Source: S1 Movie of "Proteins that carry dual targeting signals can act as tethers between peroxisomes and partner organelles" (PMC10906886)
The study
The authors work mainly in budding yeast (Saccharomyces cerevisiae). They ask how proteins carrying targeting signals for two organelles are sorted, and whether they and the protein import machinery have any bearing on how peroxisomes associate with mitochondria or the endoplasmic reticulum.

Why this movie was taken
It compares peroxisomes in living control cells (left panel) and in cells lacking PEX5 (Δpex5, right panel). Pex5 is the cytosolic receptor that brings proteins with a PTS1 signal to peroxisomes. The grey-scale signal is fluorescence marking peroxisomes; the exact marker is not stated for this movie (related still images use the peroxisomal membrane proteins Pex3-GFP or Pex14-mNeonGreen). Dashed lines appear to be cell outlines. Excitation time 400 ms, gain 228. The methods say movies represent 40 s; no clock is printed and the frame interval is not given. The length of the scale bar (left panel) is not stated for the movie; it is 5 µm in the related still images.

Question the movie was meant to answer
How do peroxisomes behave over time in control cells and in cells without Pex5, and does their movement differ?

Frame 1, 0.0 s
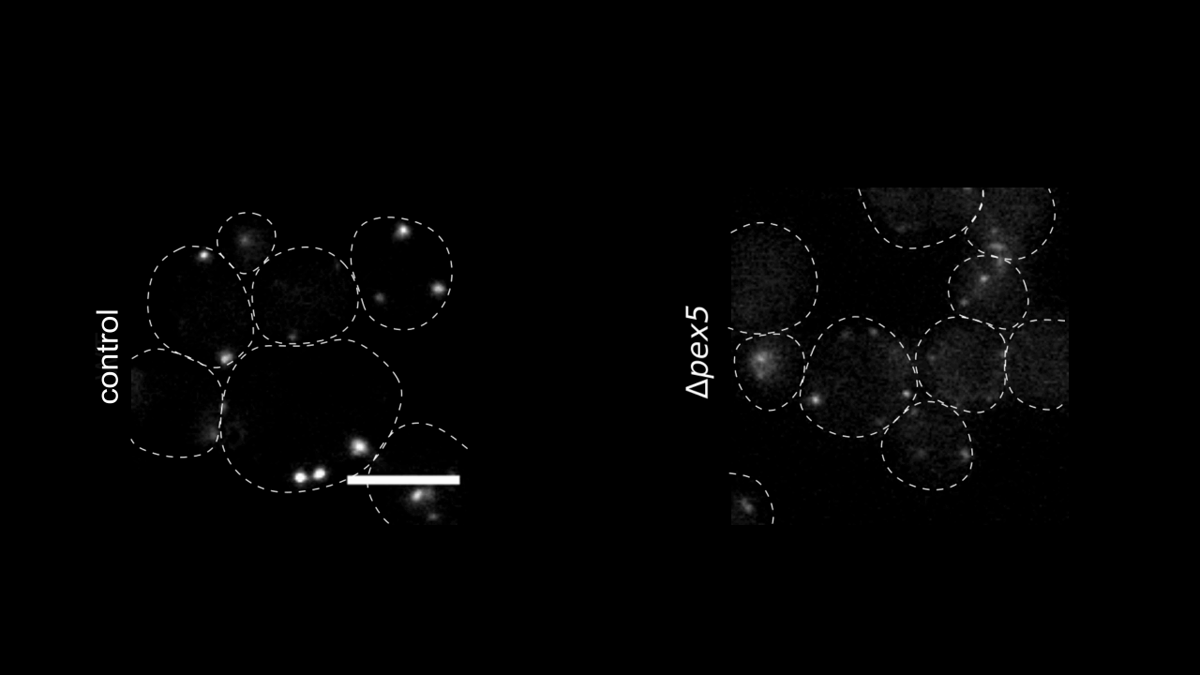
Budding yeast keep a handful of peroxisomes, single-membrane organelles that house fatty-acid β-oxidation. Pex5 normally binds PTS1 proteins in the cytosol and delivers them to the docking complex containing Pex14 on the peroxisomal membrane. From other work, Inp1 anchors some peroxisomes at the cortex while Myo2, recruited by Inp2, carries others along actin into the bud, and contacts with mitochondria and ER further restrict where they go. A protein with signals for two organelles could be held by both import machineries and so bridge them; removing Pex5 tests whether PTS1 import contributes to such tethering, with motion as the readout.

At the start, control cells hold a few compact peroxisomes, many at the cell periphery, including a close pair in the large cell, which may be neighbours or a recent division. Δpex5 cells still have discrete puncta, so peroxisomal membranes persist without the receptor, as expected if the marker is a membrane protein that does not need Pex5. Their puncta look fainter over a cytoplasmic haze, though display scaling could contribute. In the close-up, one small cell holds two puncta, and an elongated signal lies at its border with the cell above, possibly peroxisomes near a bud neck. Mobility cannot yet be judged.

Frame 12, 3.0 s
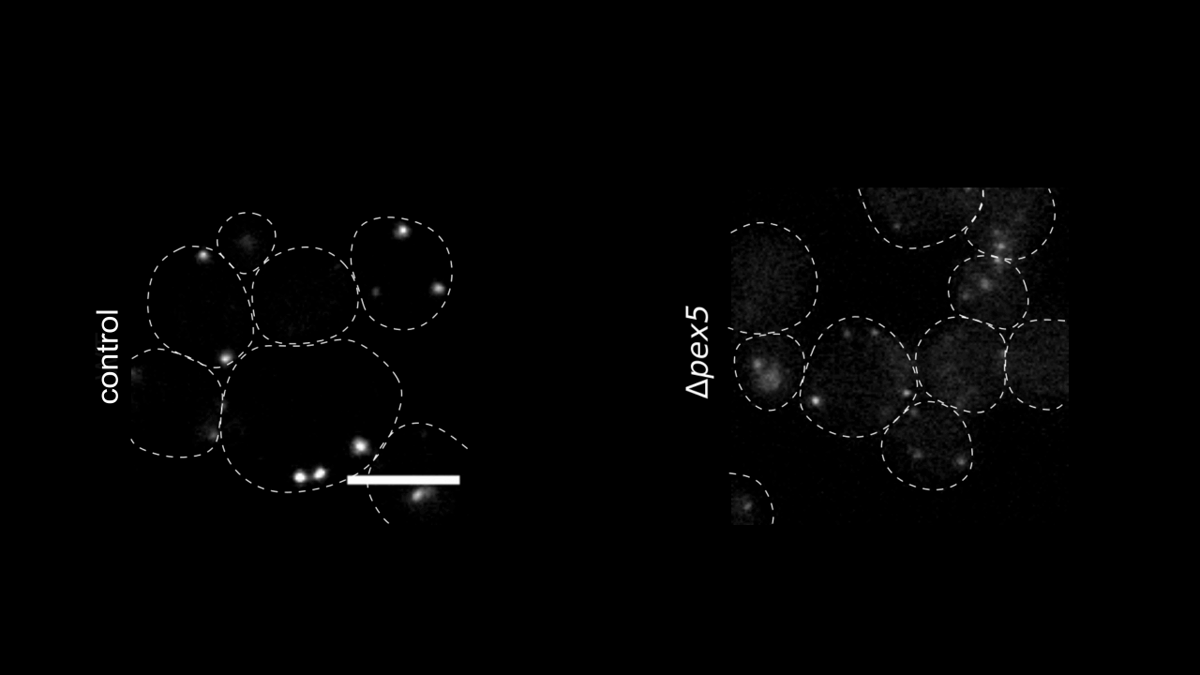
Most control peroxisomes behave as if held in place. The close pair and its neighbour in the large cell, and the bright cortical puncta in the other cells, keep their positions, which fits anchoring at the cortex or to another organelle. The pair stays two separate bodies, with no visible fission or fusion. Yet two dimmer control peroxisomes move: one in the partly visible lower cell shifts about 0.7 µm in 1.4 s (if the bar is 5 µm) before blurring out, and an inner one in the upper right cell shifts about 0.3 µm. Free diffusion, a motor or a moving partner organelle could do this.

Δpex5 cells are also mixed. In the small cell on the left, a compact punctum and a broad signal that first overlapped come apart, mostly because the broad one, perhaps out-of-focus peroxisomes, shifts away. Puncta in the small upper cell rearrange, and the elongated signal at its border resolves into compact spots, favouring several peroxisomes there. Yet the large Δpex5 cell keeps its brightest puncta at the periphery, so some retention survives without Pex5. Short shifts in both strains mean looser tethering in the mutant cannot yet be claimed.

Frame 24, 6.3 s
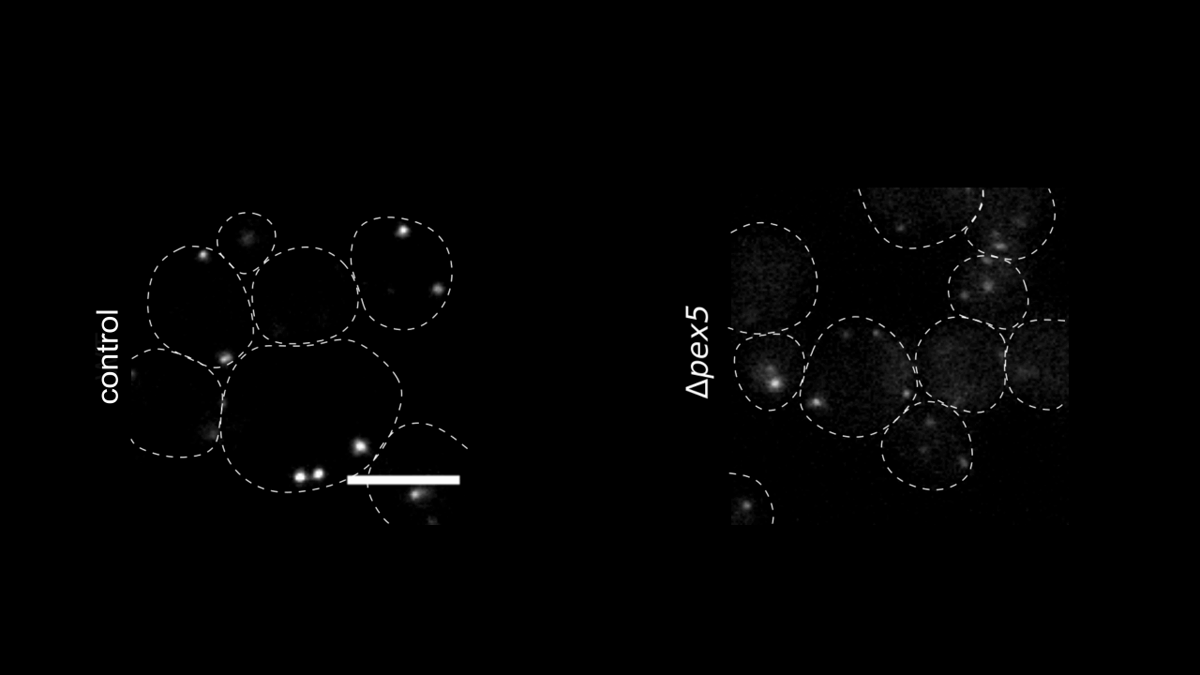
Without Pex5, some peroxisomes now make sustained excursions while others stay put. In the lowest complete Δpex5 cell, a punctum leaves the border facing the large cell at about 4 s and works inward in mostly small steps, as if it had lost or never had a firm cortical anchor; diffusion, drag by a moving partner organelle or Myo2 transport could all do this. In the small left cell, a bright compact focus emerges where the broad signal lay and drifts toward the lower right edge, while the original compact spot fades. This supports out-of-focus peroxisomes as the source of the broad signal, so part of the change is movement in depth.

The large Δpex5 cell still keeps its peripheral puncta, suggesting that Inp1-type anchoring or other tethers work without Pex5. The bright control peroxisomes, including the close pair, remain fixed, but the dim inner one in the upper right control cell drifts inward by about 0.5 µm (if the bar is 5 µm) and fades. More mutant peroxisomes seem loose, yet wandering is not unique to Δpex5.

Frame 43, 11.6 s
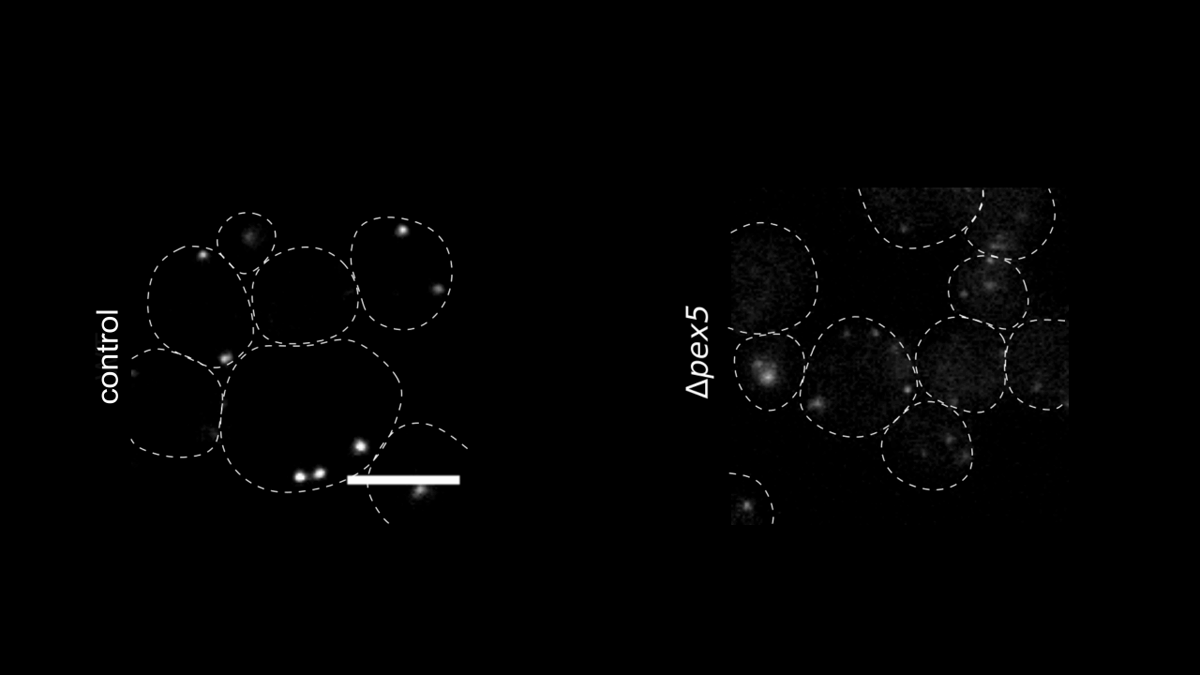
In the small left Δpex5 cell, the peroxisome that had separated does not keep going. Its compact focus holds near the lower right edge until about 8.8 s, then drifts back toward the broad signal. Such a reversal argues against steady Myo2 transport and fits local wandering, perhaps on a loose tether or a moving partner organelle, though movement in depth could contribute. In the lowest complete Δpex5 cell, probably the same punctum followed earlier crosses further from the border facing the large cell toward another on the far side, with one quick step at about 7 s, when it is briefly blurred, and then slow creep. If it is one body, it has travelled about 2 µm by 10.5 s (for a 5 µm bar), roughly half the cell's width.

In the right-edge Δpex5 cell, a peroxisome comes into focus at about 7 s, jitters, and shifts about 0.6 µm by 11.6 s.

The large Δpex5 cell still retains its peripheral puncta; its brightest blurs and dims almost in place, likely from a focus change. Bright control peroxisomes remain pinned, including the unchanged pair, although the inner one in the upper right cell is lost from view by about 10 s and one in the partly visible lower cell shifts slightly. Loss of Pex5 appears to loosen only a subset.

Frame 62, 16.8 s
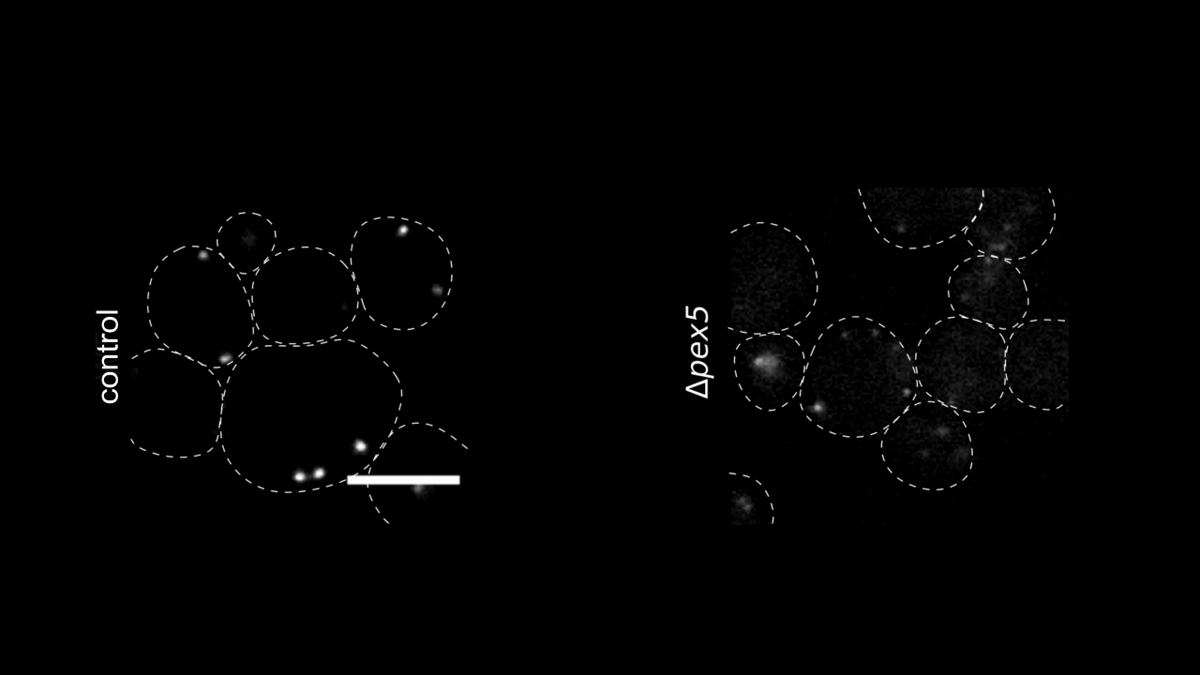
Peroxisomes in the small left Δpex5 cell keep jostling over short distances. The broad signal resolves into two bodies by about 12 s; the lower one sharpens at about 13-14 s, creeps toward its neighbour, then blurs until the two are barely separable. They more likely overlap than fuse, since mature yeast peroxisomes are not thought to fuse routinely. Confined wandering, with movement in depth, still fits better than directed Myo2 transport.

In the lowest complete Δpex5 cell, the moving punctum creeps on until about 14.6 s and blurs. A sharp punctum then appears at 15.4 s about 0.7 µm back from there, further from the far end of the cell (if the bar is 5 µm). It could be the same peroxisome turning back or another entering focus, so identity is lost here. The mobile peroxisome in the right-edge cell holds near its new site until about 14 s and then fades, and puncta also dim in the small upper cell, through defocus or perhaps bleaching.

The large Δpex5 cell keeps its peripheral puncta. The blurred brightest one sharpens again, which supports a focus change, but it now lies about 0.3 µm along the edge from its starting place, so it is retained without being fixed. Control peroxisomes, including the pair, stay fixed, but the signal in the partly visible lower cell briefly looks double, then dims, so some control peroxisomes also move.

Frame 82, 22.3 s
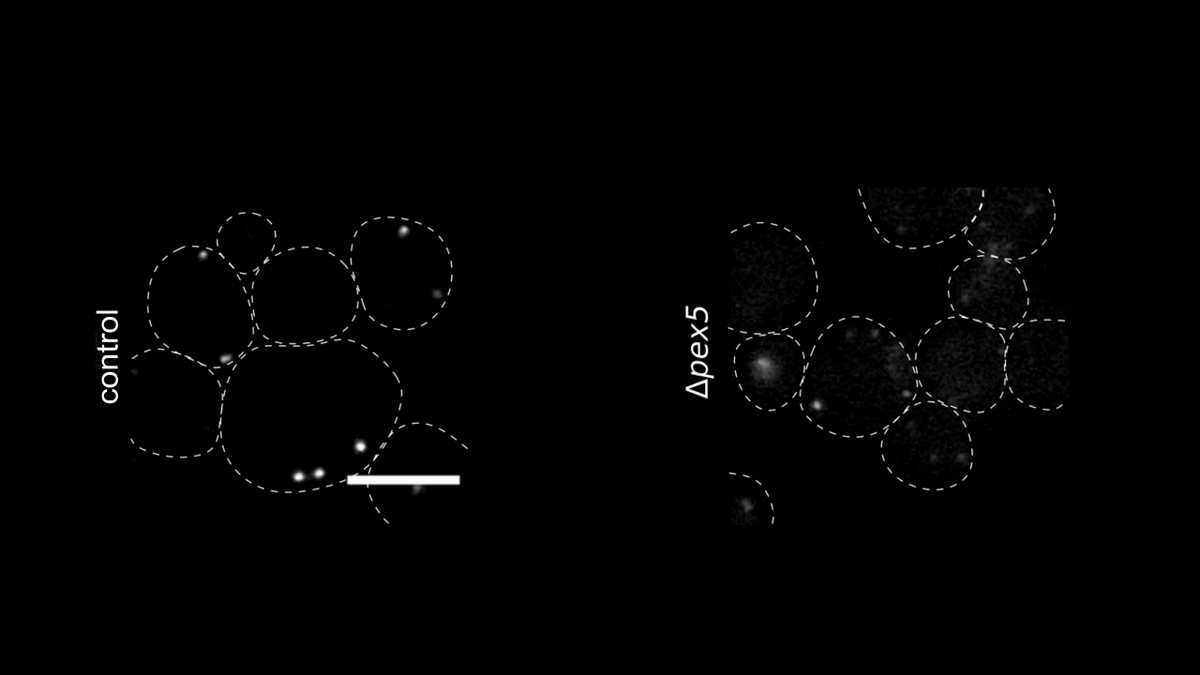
Without Pex5, peroxisomes go on wandering locally. In the lowest complete Δpex5 cell, the innermost sharp punctum moves about 0.7 µm (if the bar is 5 µm) from 16.8 to 18.5 s, away from the large cell and toward the edge facing the next neighbour, and is lost by 19 s, probably out of focus. Two others persist, one held at the far edge and one beside it that creeps slightly. In the small left cell, the two bodies merge into one broad signal with mostly a single peak, which still fits overlap and defocus better than fusion.

Retention also persists in the mutant. In the small upper cell, a punctum sharpens by 17.7-18.8 s and then stays near one edge, while the signal at the border above it changes shape diffusely. The large cell keeps its peripheral puncta. Tethers that do not need Pex5 therefore probably hold some peroxisomes.

The bright control peroxisomes, including the pair, remain pinned, but the dimmer cortical one in the upper right cell slides along the edge by about 0.2 µm, and the signal in the smallest cell fades almost out of view at about 19-20 s, probably by movement in depth. Weak mutant signal still limits the comparison.

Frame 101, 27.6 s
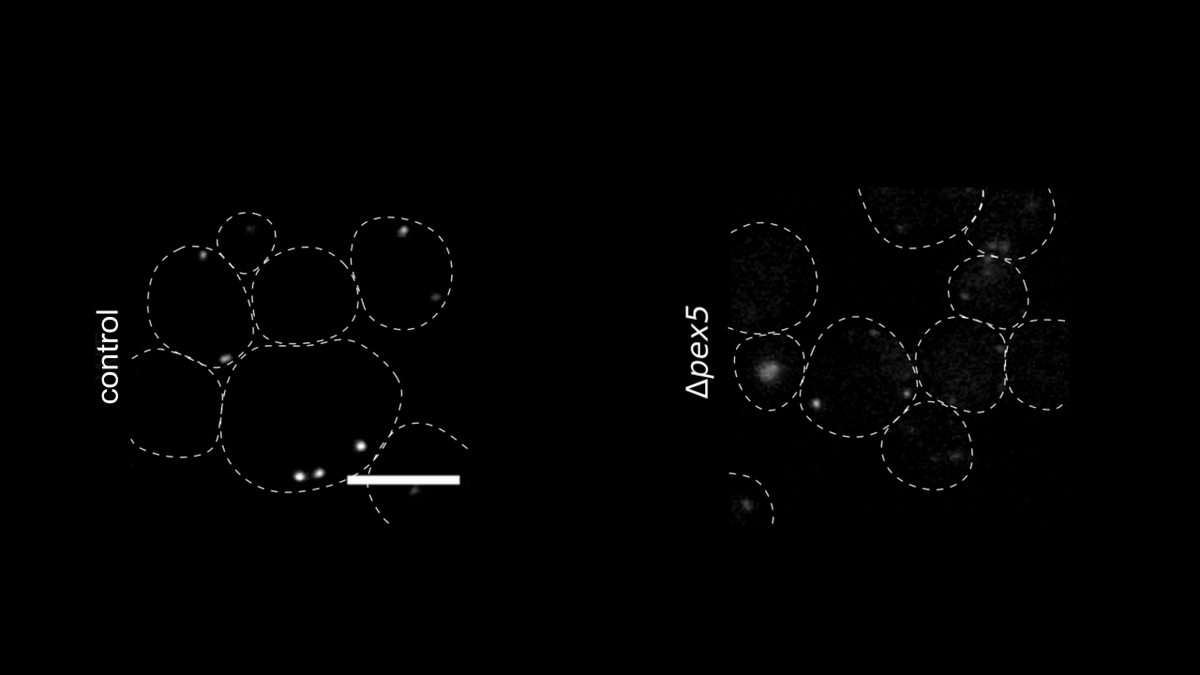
Peroxisomes in the small left Δpex5 cell stay confined but restless. A compact spot sharpens at the upper left of the broad signal at 24.8 s and is lost into it within about a second; the peak then lies further toward the lower right. The spot's re-emergence suggests that a separate body persisted inside the merged signal, supporting overlap over fusion. In the lowest complete Δpex5 cell, the punctum at the far edge brightens at about 24-26 s and the one beside it keeps its place; the two come close to touching at 27.6 s but stay distinct. A faint third signal shows at intervals near the border facing the large cell.

The large Δpex5 cell keeps its two brighter peripheral puncta, while one of its upper pair sharpens, fades and nearly vanishes with little lateral travel, so it looks retained but drifting through focus. In the small upper cell the edge punctum moves a fraction of a micrometre away from the upper border at about 25 s and comes back by 26.5 s, as if on a loose tether.

Bright control peroxisomes, including the pair, remain pinned, but the dimmer cortical one in the upper right cell keeps sliding along the edge. A faint punctum becomes clearer in the smallest control cell, possibly a bud, but no path of entry is seen, so movement into focus is likelier than fresh Myo2 delivery.

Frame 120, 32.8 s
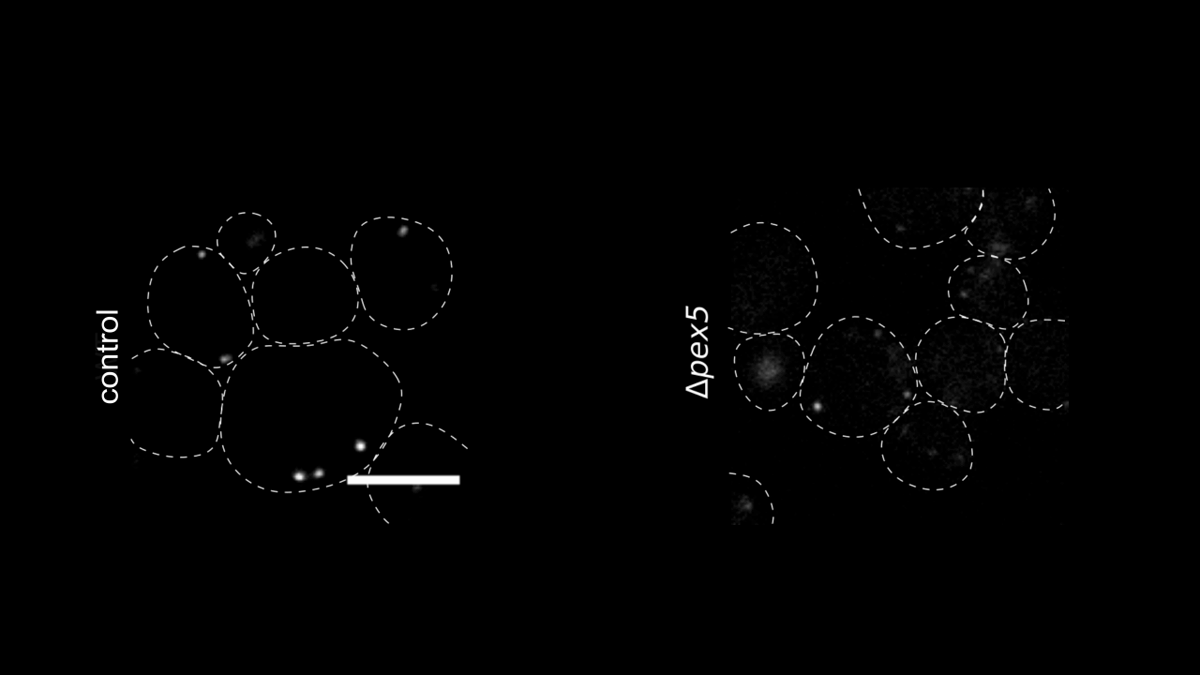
Δpex5 peroxisomes now shift mainly through depth, and several are plainly retained. In the small left cell, the merged signal keeps a sharp peak until about 30 s, then spreads into a dim patch in nearly the same place. Defocus of its peroxisomes explains this better than transport, and bleaching alone would not broaden the signal. In the lowest complete cell, a third punctum becomes distinct near the border facing the large cell at about 28-30 s and stays there, while the other two flicker at their sites on the far side. All three look held, although this cell had a freely moving peroxisome earlier.

The large Δpex5 cell still holds its two brighter peripheral puncta, and its upper one, nearly lost before, stays faintly visible at the same site, which supports retention with focal drift.

Control peroxisomes are not uniformly fixed. The pair and its neighbour remain pinned, but in the upper right cell the dimmer cortical punctum, which had slid one way along the edge, drifts back by about 0.4 µm (if the bar is 5 µm) as it fades, and in the smallest cell the signal broadens and shifts inward. Such a reversal in a control cell resembles the wandering seen in Δpex5, so the difference between the strains is probably one of degree.

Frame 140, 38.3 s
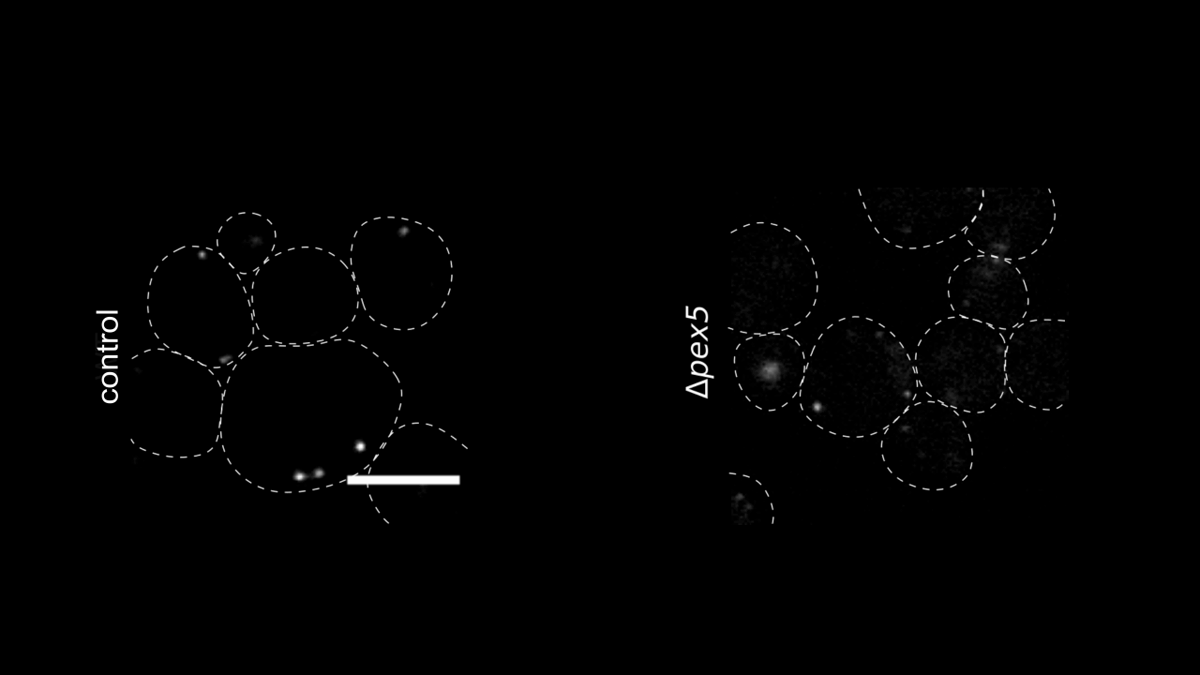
Without Pex5, one peroxisome now creeps along the periphery. In the small upper Δpex5 cell, the edge punctum moves about 0.35 µm (if the bar is 5 µm) away from the upper border in slow steps. It returns to a place it occupied at the start and visited again at about 25 s, so it shuttles within a small range rather than travelling on. A loose or sliding cortical tether, or a moving partner organelle, could explain this. Just inside that border, a compact spot sharpens by about 35 s and stays, suggesting a peroxisome near the contact.

In the small left cell, the dim patch regains a sharp peak by 37.5 s, supporting earlier defocus over bleaching. In the lowest complete cell, the punctum near the large cell's border holds its place while its two companions blur. In the partial cell at the lower edge, one signal resolves into two puncta, as it has before, probably by separation or refocusing. The large cell keeps its peripheral puncta, and the lost member of its upper pair faintly returns near its old site, consistent with retention.

The bright control peroxisomes stay pinned. Weak signal still spans the gap in the close pair, perhaps a thin membrane connection, a dim third body or overlapping blur, but it is too weak to call division.

